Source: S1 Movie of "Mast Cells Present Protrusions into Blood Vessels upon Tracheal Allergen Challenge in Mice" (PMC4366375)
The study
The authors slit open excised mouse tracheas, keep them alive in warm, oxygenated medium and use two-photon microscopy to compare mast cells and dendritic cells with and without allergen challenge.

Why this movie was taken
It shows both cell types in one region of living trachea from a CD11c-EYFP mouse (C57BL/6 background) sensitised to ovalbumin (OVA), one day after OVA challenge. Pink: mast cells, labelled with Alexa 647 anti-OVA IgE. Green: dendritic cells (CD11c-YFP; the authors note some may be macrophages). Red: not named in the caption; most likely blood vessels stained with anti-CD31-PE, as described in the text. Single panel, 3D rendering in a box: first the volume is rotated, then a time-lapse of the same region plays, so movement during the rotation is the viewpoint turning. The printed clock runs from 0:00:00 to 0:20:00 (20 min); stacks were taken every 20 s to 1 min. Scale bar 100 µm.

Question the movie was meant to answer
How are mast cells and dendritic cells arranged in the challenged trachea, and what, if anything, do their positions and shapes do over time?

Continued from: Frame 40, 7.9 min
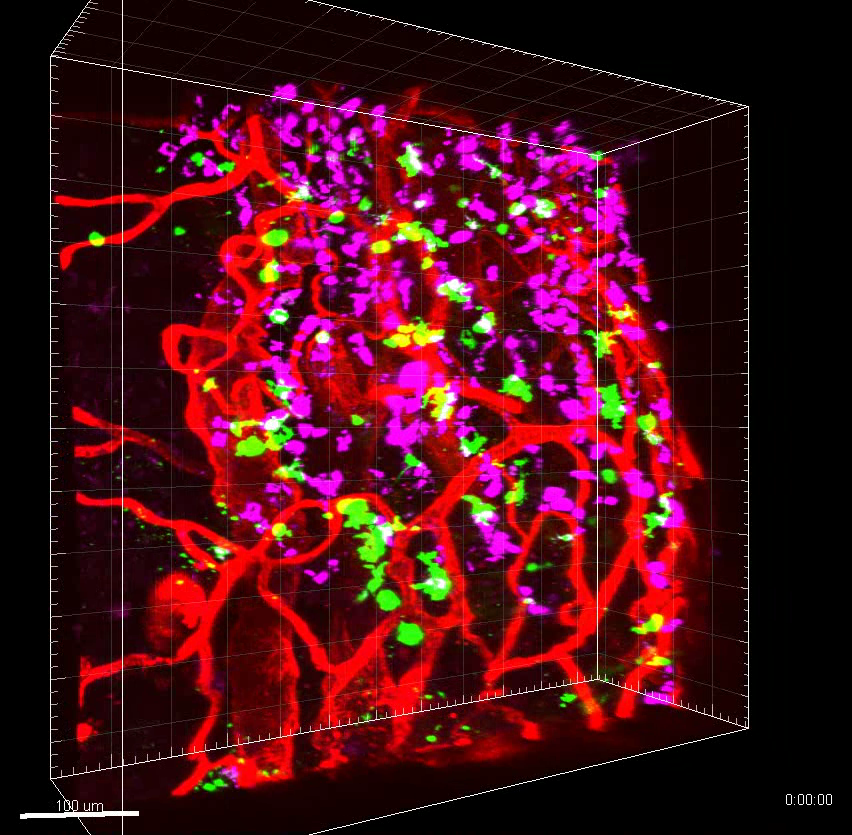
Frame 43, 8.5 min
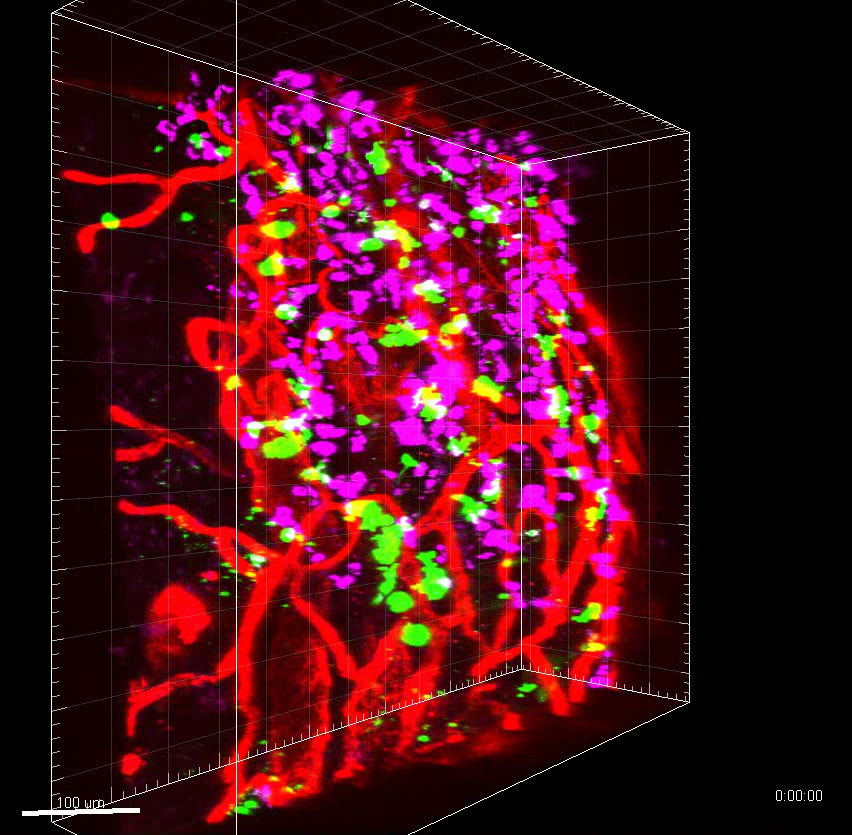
With the clock still at 0:00:00, the tissue is frozen, and the steeper opposite view mainly refines which contacts are credible. The IgE signal I called a core inside one lower YFP cell slides to that cell's margin, where a rim of IgE alone emerges. That makes a mast cell or mast cell fragment beside or behind it more likely than IgE held within.

Other pairings flip as expected from depth. A YFP cell near a blunt vessel end gains vessel overlap, a broad one higher up loses it, and a ragged one slides off a vessel onto a mast cell cluster. An elongated YFP cell along a fine capillary gains IgE overlap, so none of these demonstrates contact.

Two smooth, round YFP cells stay IgE-free and grouped with larger ones, so IgE signal is not general among YFP cells. The spindly body retains its IgE signal, and the small round cell stays on its side branch.

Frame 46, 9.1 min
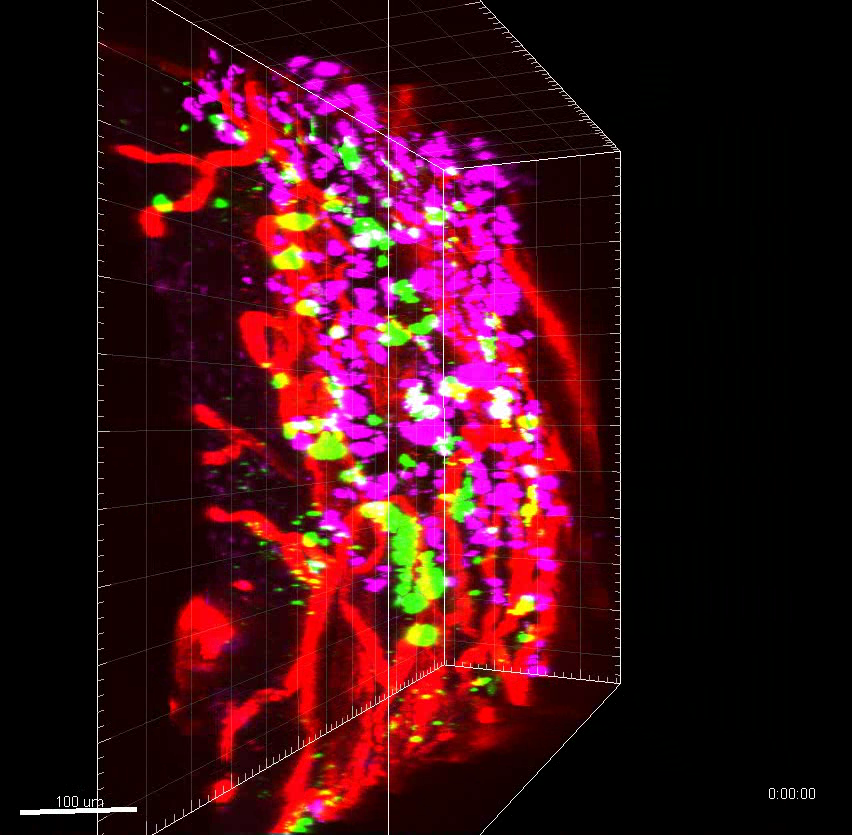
The tissue is still held at its first time point (clock 0:00:00), so the YFP cells drawing together are being projected onto one another, not clustering. The steeper view mainly weakens one case: the small round YFP cell on the side branch now sits toward the vessel's edge and loses some CD31 overlap. Attachment to the outer wall looks more likely than the intravascular position I kept open.

The two smooth, round YFP cells remain IgE-free, though the lower one gains vessel overlap. A small YFP cell with one slender process also stays clear of IgE and vessel signal despite lying among mast cells, so proximity alone does not give YFP cells an IgE signal. By contrast, several ragged YFP cells turn almost fully IgE-positive as mast cells line up with them, which is no evidence of uptake.

Part of the broad, faint vessel now stands clear beyond the mast cells, partly restoring my earlier reading that I had withdrawn.

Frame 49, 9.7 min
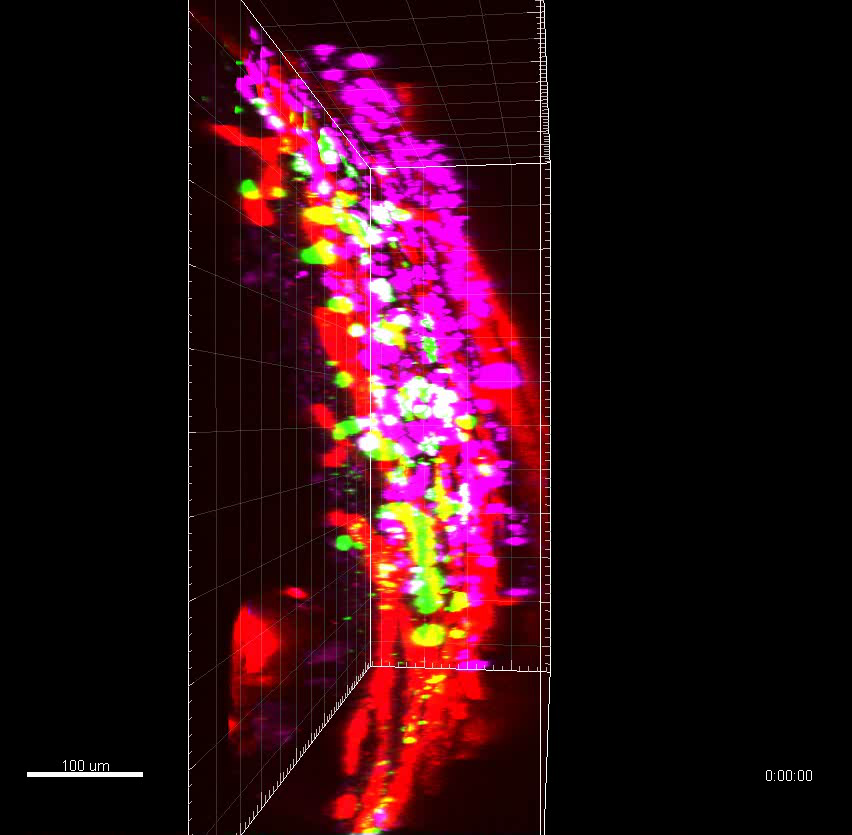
The tissue is still at its first time point (clock 0:00:00), and the near edge-on view from the opposite side independently supports the layered wall. YFP cells and fine capillaries collect toward one face, while mast cells extend toward the other. In the upper region a gap opens between a mixed YFP–mast cell strip and a deeper strip made almost only of mast cells, as I described from the first side. A few mast cells even lie beyond the deep-side vessels.

A small round YFP cell crosses a lower capillary and ends clear of it on the YFP face, so it is extravascular, probably nearer the lumen. Several ragged, IgE-positive YFP cells converge into a ring-like group, but only by projection; this is no cluster forming around a mast cell.

Mast cells now abut or overlap the broad vessel, so the clearance I described last time was at least partly sideways spacing rather than depth.

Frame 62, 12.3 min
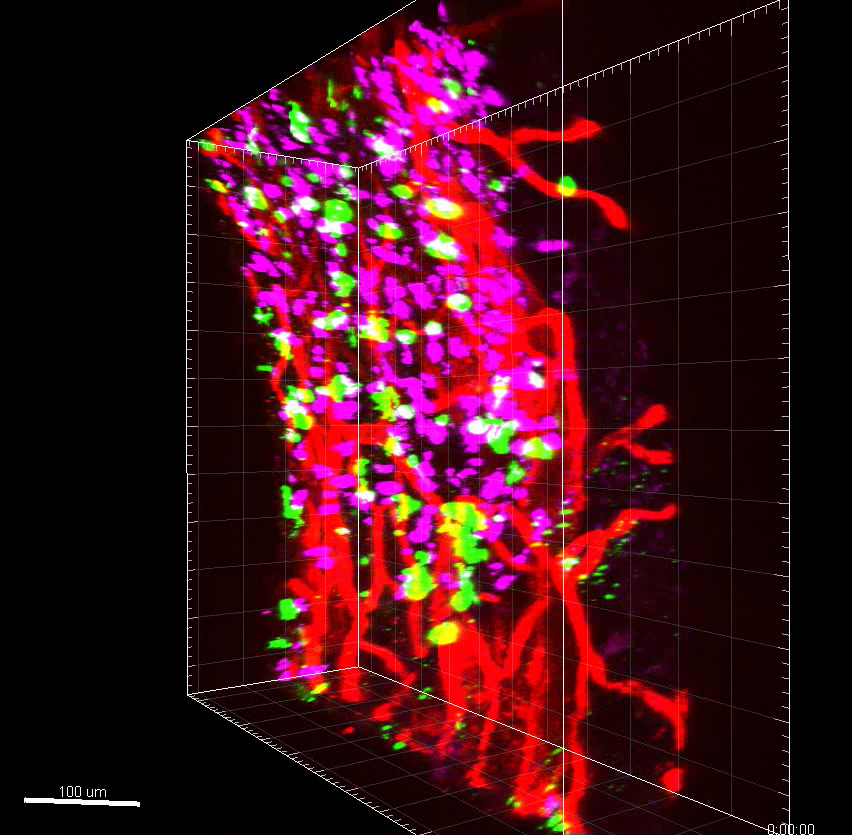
The tissue remains at its first time point (clock 0:00:00), so the YFP cells' collapse into one line and their spread afterwards come from the turn through edge-on. At the narrowest view, most YFP cells lie along the probable luminal face, a few just beyond it, while mast cells extend toward the broad, faint CD31 vessel. That repeats the layering in depth seen earlier.

As the sheet opens, the ring-like YFP group resolves into scattered cells and much IgE overlap disappears. In the lower vascular mesh, large YFP cells shed most of theirs but keep vessel overlap from this angle; because face-on most of these bodies lay between vessels, the overlap is probably projection. Few mast cells surround them, so YFP cells can occupy a vascularised area poor in mast cells, probably because the two populations follow partly different retention cues.

A small round, IgE-free YFP cell, probably the side-branch cell I followed, again sits on its vessel. Wall attachment stays likely; I discounted an intravascular position too readily. Nothing yet shows motility.

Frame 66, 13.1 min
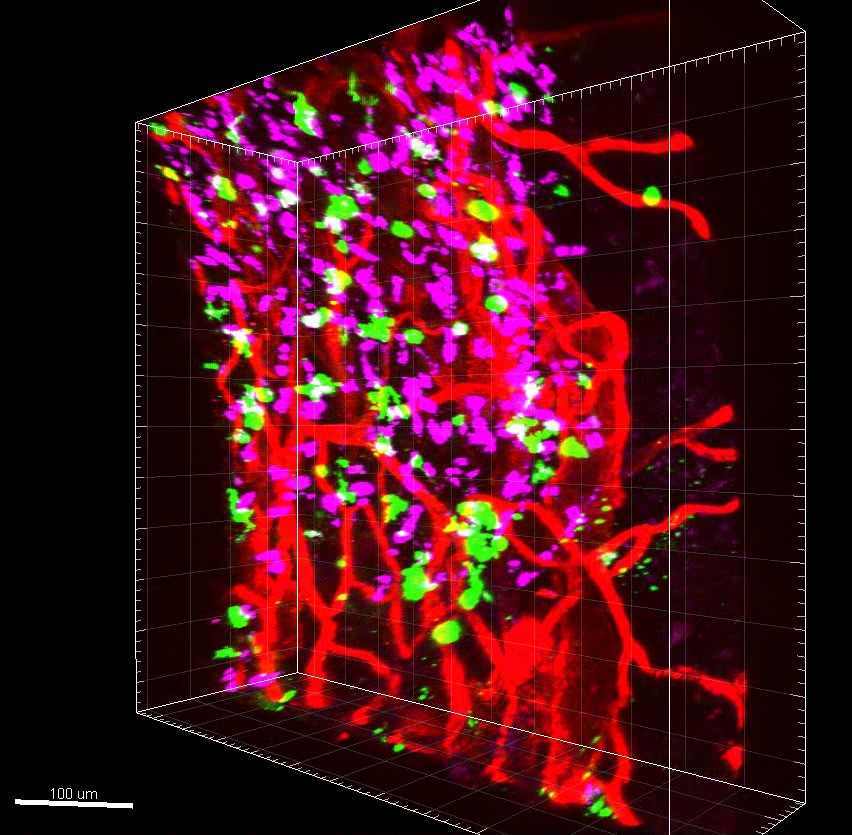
The large YFP cells in the lower vascular mesh prove to lie mostly in the tissue between vessels. As the view opens, most of their bodies slide off the CD31 signal, and only the uppermost still overlaps an arched vessel. They are therefore vessel neighbours, at a different depth. Few mast cells surround them, so the idea of partly separate retention cues still stands.

IgE overlap also sorts out. A rounded YFP cell among the mast cells loses most of its IgE overlap, and a ragged group near the outer vessel splits into YFP bodies with and without IgE. One narrow, irregular cell just above that group stays IgE-positive, leaving contact or IgE carriage possible. The small round YFP cell now bulges past the edge of its side branch, favouring attachment to the outer wall.

The clock is leaving view, last legible at 0:00:00, and all displacement fits rotation, so nothing shows crawling.

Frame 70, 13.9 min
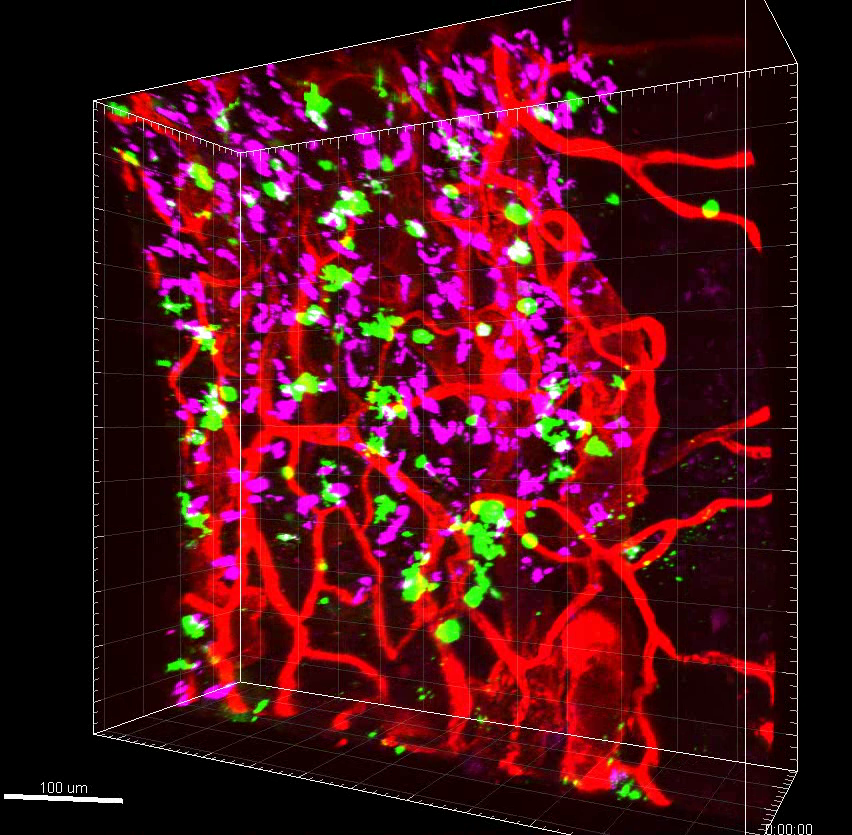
The tissue is still at its first time point (the clock, back in view, reads 0:00:00), so the turn again tests which neighbours are real. Two small round YFP cells of the lower mesh fall on fine capillaries at this angle, but both stood clear of vessels in the opening face-on view, and one had already slid off its branch on the other side. The overlap is therefore probably projection, and both cells are extravascular. Another tiny body slides off its branch, and the larger round cell below the YFP group loses most of its vessel overlap, so these too lie outside vessels. A further round cell emerges from behind that group and ends over a curved vessel, an overlap that may only be projection. The side-branch cell regains CD31 overlap but still reaches its vessel's edge.

A large YFP cell in the mesh trades IgE overlap for vessel overlap, so neither proves contact.

The rounded CD31 structure now falls over a broad, fainter vessel and looks like its domed end. Edge-on, however, it lay well apart on the YFP side, whereas broad, faint vessels lay on the mast cell side. The two are probably unconnected, and a fragment or a cut vessel is likelier than a blind-ended lymphatic.

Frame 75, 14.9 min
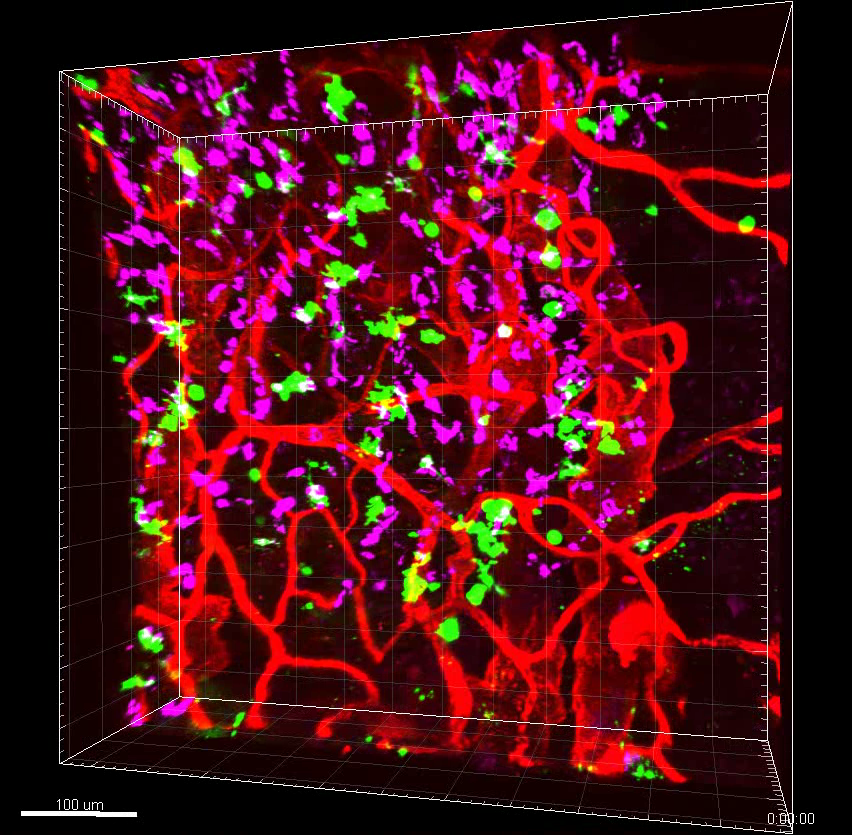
The tissue is still at its first time point (clock 0:00:00), and the two small round YFP cells of the lower mesh now slide off the capillaries they seemed to sit on, as expected of cells outside vessels. They move to opposite sides of their capillaries, so one probably lies shallower and the other deeper than its vessel. The round cell over the curved vessel also comes clear, confirming that its overlap was projection. These cells are therefore extravascular, perhaps rounded macrophages or dendritic cells. Of the small round cells followed here, the side-branch cell still overlaps its vessel, so wall attachment remains likely.

A broad YFP cell among the mast cells sheds its vessel overlap but keeps IgE signal along one side, leaving mast cell contact possible. The spindly body also stays IgE-positive.

The rounded CD31 structure shifts toward the edge of the broad vessel, which again shows that the two lie at different depths.

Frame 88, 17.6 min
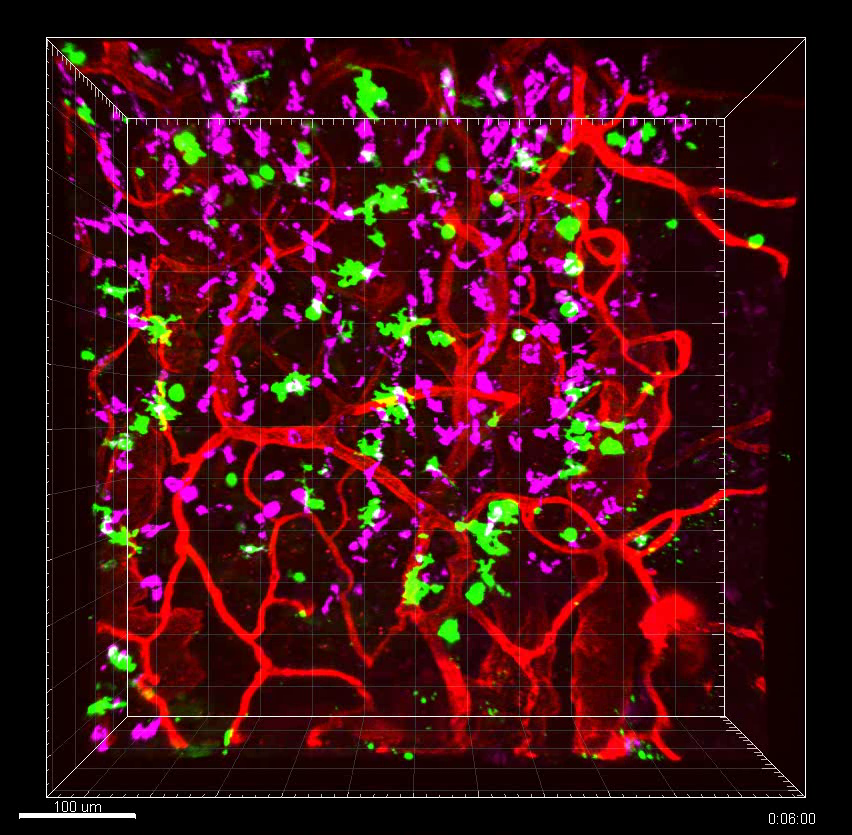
Mast cells and nearly all YFP cells stay anchored in the airway wall during the first minutes of real time-lapse. The rotation finishes at 0:00:00, back on the YFP side, and then the clock runs to 0:06:00. From 0:01:00 on, mast cells keep their places along and between vessels, with no dispersal of their IgE signal, and ragged YFP cells keep their broad outlines. In other work, intraepithelial airway dendritic cells are likewise sessile, whereas rounder subepithelial ones migrate (PMC7053491).

One round YFP cell does begin to move. In the column beside the looped vessel, it withdraws a thin process that trailed from it at 0:01:00, and by 0:06:00 its body has shifted about 3 µm away from where that process lay, while the round cell next to it stays put. This is probably slow amoeboid crawling; at about 0.6 µm per minute it is far slower than the 2 µm per minute used elsewhere to call tracheal cells motile (PMC5429620).

The side-branch YFP cell stays put, but an excised trachea has no blood flow, so this does not exclude an intravascular position. The spindly body's IgE signal persists, and several round YFP cells show a patch or band of IgE within the YFP outline. They may hold IgE or mast cell material, unless a mast cell lies in front or behind. CD31 signal has begun to dim along unchanged vessels.

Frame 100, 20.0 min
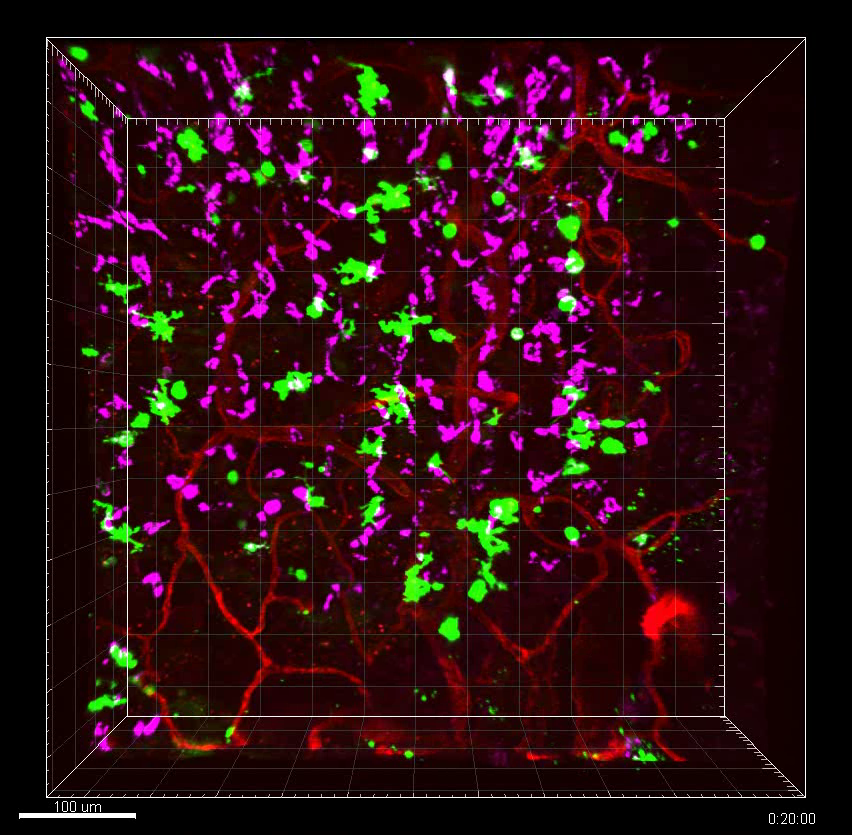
Mast cells and almost all YFP cells stay resident to the end: as the clock runs from 0:06:00 to 0:20:00, bodies hold their places to within about a micrometre once shared tissue drift of 2–3 µm is discounted. The round YFP cell that had begun to shift is the clear exception. It continues in the same direction until about 0:13:00, ending about 7 µm from its 0:01:00 position, then stalls and shows a thin process behind it again. It is probably crawling slowly, or relocating briefly, between mast cells that do not move. Several ragged YFP cells subtly change their edges, and a large one beside the looped vessel draws out a blunt point, probably local probing by actin remodelling.

The two kinds of IgE overlap now separate. The moving cell slides past IgE-positive mast cell material that stays behind, so its changing overlap is mainly projection. A small compact round cell shifts nearly 5 µm relative to an adjacent mast cell and its IgE signal goes with it, which favours IgE or mast cell material on or in that cell, although autofluorescence is not excluded.

Mast cells retain their elongated outlines. Their IgE signal fades gradually by about a fifth, similarly in all cells, and CD31 signal by more than half while vessel paths persist. Dye bleaching is likelier than degranulation or vessel regression, and the side-branch YFP cell's loss of CD31 overlap is not detachment. Twenty minutes cannot exclude intermittent migration.

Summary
Mast cells hold IgE on FcεRI, poised to degranulate when antigen crosslinks it. Nearby CD11c-YFP dendritic cells, and probably some macrophages, can sample the same antigen. One day after OVA challenge, both populations live in a vascularised airway wall, but not evenly. While the volume made a full turn (labels 0.0 to about 16.6 min, clock 0:00:00), edge-on views showed YFP cells in a thinner layer toward one face, probably the luminal one, and mast cells reaching deeper. Much IgE–YFP and YFP–vessel overlap proved to be projection, so many supposed contacts and perivascular positions did not hold up.

Living behaviour appears only as the clock runs from 0:00:00 to 0:20:00. Mast cells kept their places and elongated outlines. Nearly all YFP bodies also stayed, to within about a micrometre after drift, and some ragged cells subtly changed their edges, probably by actin-driven probing. One round YFP cell withdrew a trailing process and moved about 7 µm between stationary mast cells, then stalled. IgE signal faded evenly by about a fifth and the presumed CD31 signal by more than half along unchanged vessels, most likely from dye bleaching rather than degranulation or vessel regression.

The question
Mast cells and dendritic cells share the challenged wall with overlapping but different depth ranges (3.2 and 9.7 to 10.1 min). Mast cells are dense over about two-thirds of the region; some line vessels, many lie between them. YFP cells are fewer, ragged or round, and mostly extravascular. Over 20 minutes mast cells did not visibly crawl; YFP cells mostly reshaped their edges in place, with slow displacement of one round cell and slighter displacement of a second (compare 16.8 with 17.6 and 20.0 min).

The movie answers arrangement and short-term positional stability clearly, but fine shape change and contact only partly: a companion movie of this study follows a mast cell probing a vessel at close range, a scale easily lost in this rendering. It cannot show what challenge changed, because it has no unchallenged control, and it cannot exclude intermittent migration.

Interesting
1. A small compact YFP cell keeps its IgE signal through the turns and carries it along when it shifts nearly 5 µm relative to a neighbouring mast cell. It may have bound IgE or engulfed mast cell material. Confidence is moderate for signal on or in that cell and low for its source, since autofluorescence could contribute; in the moving round cell the overlap is mainly mast cell material left behind. High-resolution optical sections, labelled isotype controls and mast cell-deficient mice would test this.

2. The lower vascular mesh holds few mast cells yet several large YFP cells. The sparseness is clear; its cause is not. It may mark cartilage, different retention cues or poor IgE access. Cartilage imaging plus a mast cell reporter independent of IgE would separate these.

3. Ragged YFP cells probe in place, whereas the cells that changed position were round. In other airway work, intraepithelial dendritic cells with many dendrites are sessile and amoeboid subepithelial ones migrate (PMC7053491), so shape may mark a similar division here; the side-branch round cell may instead be monocyte-like. Confidence in the shape difference is moderate, in identity low, as only one or two round cells moved. CD64, MHC II, CD103 and CCR2 staining after longer imaging, with a luminal vessel label for the side-branch cell, would test it.

